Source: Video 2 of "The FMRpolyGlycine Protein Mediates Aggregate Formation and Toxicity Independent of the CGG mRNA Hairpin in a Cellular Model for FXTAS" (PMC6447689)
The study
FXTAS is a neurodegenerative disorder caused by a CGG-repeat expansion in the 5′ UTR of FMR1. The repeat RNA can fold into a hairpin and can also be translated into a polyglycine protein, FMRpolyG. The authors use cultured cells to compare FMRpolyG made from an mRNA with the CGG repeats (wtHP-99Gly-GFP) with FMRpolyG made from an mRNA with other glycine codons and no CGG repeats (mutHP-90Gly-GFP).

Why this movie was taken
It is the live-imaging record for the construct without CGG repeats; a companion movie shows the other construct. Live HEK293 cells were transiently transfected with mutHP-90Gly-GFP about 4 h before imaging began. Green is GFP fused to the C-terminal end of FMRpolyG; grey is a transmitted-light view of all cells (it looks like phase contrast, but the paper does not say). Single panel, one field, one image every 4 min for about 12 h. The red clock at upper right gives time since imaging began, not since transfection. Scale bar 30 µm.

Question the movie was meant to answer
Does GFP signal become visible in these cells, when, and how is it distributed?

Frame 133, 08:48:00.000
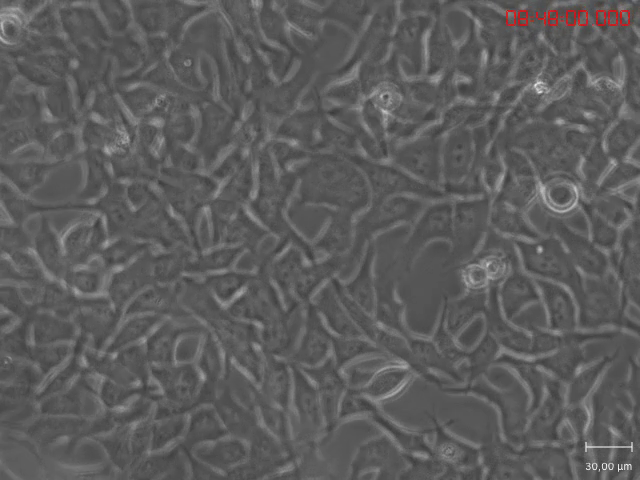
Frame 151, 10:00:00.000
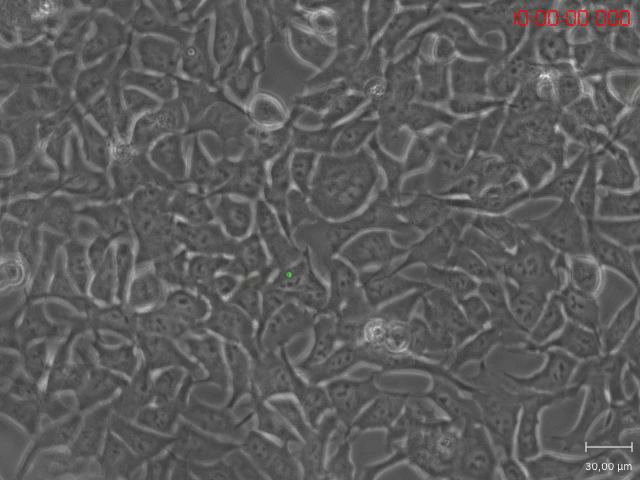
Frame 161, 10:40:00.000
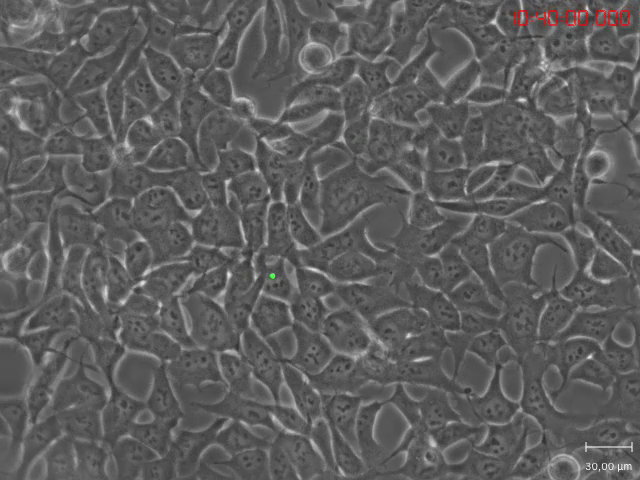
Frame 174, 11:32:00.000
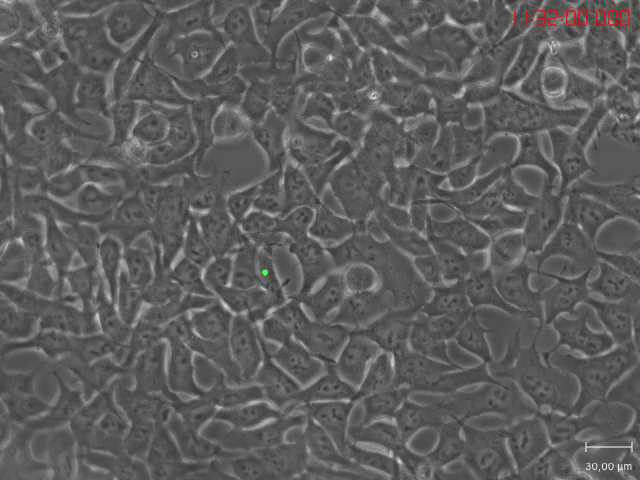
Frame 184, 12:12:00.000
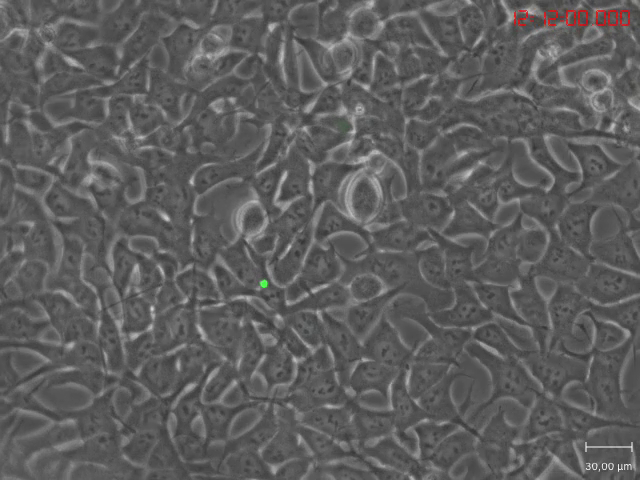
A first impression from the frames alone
FMRpolyG-GFP focus appears in one step, without a visible diffuse pool before it, from an mRNA lacking CGG repeats. Seen: no signal at 09:40, a trace at 09:44, a compact spot by 09:48, then a several-fold brighter spot within about 12 min, with no clear diffuse halo then or later. The spot moves with its host. Inference: polyglycine may condense once a local threshold or rare seed is reached while the soluble pool is still below display threshold. If so, neither the repeat RNA nor its hairpin is needed to form a focus. Alternatives are a focus moving into the focal plane, a display cut-off hiding a diffuse pool, or a fluorescent particle, although persistence and growth weigh against a particle.

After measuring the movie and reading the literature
Polyglycine clump seen before any visible haze
In the one cell followed here making a fragile-X polyglycine protein without the repeat RNA, the first visible sign of the protein is a small clump that brightens over about half an hour, but the movie's colour compression could hide an earlier haze.

The decisive tests cannot be run here: raw GFP counts before onset, a z-stack, and many cells. What follows rests on one focus in one cell of this movie and one measured focus in its companion.

The spot is real. No green is found at the host before frame 147 (09:44); a small focus is present at 09:48 and stays with its host to the end. The description needs a correction: it is a ramp, not a step. Integrated signal climbs for about half an hour, reaching half of its first plateau after about 16 min, then rises unevenly for two hours.

The interesting claim is what is missing: no diffuse green before or around the focus. The annulus stays near zero, with single frames slightly positive and others negative. But colour is coarsely coded, the faintest signal appearing in 16-pixel blocks of one to two grey levels. Spread through a cell, that hidden amount would exceed the focus at first appearance and equal about 15-30% of its first plateau. So 'focus before visible haze' holds for the display; 'focus before pool' is untested. Another group reports dispersed signal accompanying foci in COS7 cells.

Focus drift is disfavoured. A sharper earlier frame lacks the spot, a blurrier later one shows it brighter, and sharpness and spot signal are uncorrelated after the ramp. The phase image does sharpen slightly at onset, sharpness drifts upward in the companion movie too, and the spot's own height is unknown.

The companion, with CGG repeats, shows a similar course in its one measured focus, so the pattern does not separate the constructs.

Each movie also holds one diffuse cell without a settled focus. Two focus cells without haze and two hazy cells without focus would fit rare seeding. But the diffuse readings are unstable: the companion's cell drops from about 15,000 to 750 units and returns, and the cell here becomes concentrated late. I therefore lowered this reading to 0.2.

CGG-independent aggregation is the source paper's headline, and the onset is in its text and legend, although 40-75 min later than I read. I opened Figures 1, 3, 4 and 6 and read the supplement as text; none shows a growth curve. The nearest independent paper obtained inclusions from mixed glycine codons in neurons, in fewer cells than with CGG (25.0% versus 48.5%). Threshold-triggered growth is known for huntingtin in yeast. What is left as new is a half-hour brightening course in one cell per construct: a minor case of a known kind.

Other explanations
1. A comparable diffuse pool was present and hidden. For: background chroma is essentially zero and the second cell appears as one 16 px block. Against: no measurement excludes it; compatible with the best explanation. A hidden pool at least as large as the focus at first appearance: about 0.75.
2. An existing focus came into the focal plane. For: small sharpening at 146-147, ring look at 150-151, upward sharpness drift in Video_1. Against: no spot in sharper frame 140, brighter spot in blurred 152, no correlation after the ramp. The spot's own z is unknown. About 0.1.
3. Fluorescent particle. Against: growth, co-movement, similar round foci in the figures. About 0.03.
4. Codec artefact. Pale blocks and magenta fringe are; the core spot (peak up to 195, 38 frames) is not. Under 0.01.
5. Gathering at a perinuclear site rather than self-nucleation. The spot lies beside the nucleus; little MTOC overlap in the paper. Not separable here; about 0.1.

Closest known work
NEAREST: PMC6447689 (source; opened in passages), same construct and movie; reports aggregate onset and CGG-independent aggregation. Left as new: only the roughly 30 min brightening course in one cell per construct, and the lack of visible haze around those foci.
PMC9410890 (Wright 2022; opened in part): FMRpolyG-GFP from mixed GGN codons in rat neurons; 25.0% versus 48.5% of cells with aggregates for CGG, GGN more diffuse despite more protein. Same: CGG-free RNA gives inclusions, cells scored diffuse or aggregated. Differs: neurons, 24 h intervals, no onset kinetics.
PMC6018535 (Derbis 2018; opened in passages): COS7, CGG construct; foci accompanied by dispersed signal over 24-96 h, which goes against 'no diffuse pool' as a general rule.
PMC12363876 (preprint; opened in passages): polyglycine FRET reporter in HEK293T, detergent-resistant puncta and seeding by homogenate.
PMC8368079 (opened in passages): huntingtin in yeast, threshold concentration measured, 82% of cells above it form inclusions.
PMC3011017 (opened in passages): mobile soluble and stable inclusion pools of huntingtin.

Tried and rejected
'One step' appearance: rejected by the 28-32 min ramp. Focus change as the cause: disfavoured, not excluded. Detecting an early pool from residual chroma: uninformative because of quantisation. Blocks beside the spot as a host halo: rejected, blocky and of both signs. Comparing absolute brightness or rates between movies: not done, display scaling unknown. Searches for a live onset record of FMRpolyG foci returned only the source paper as a match; limited to titles and abstracts.

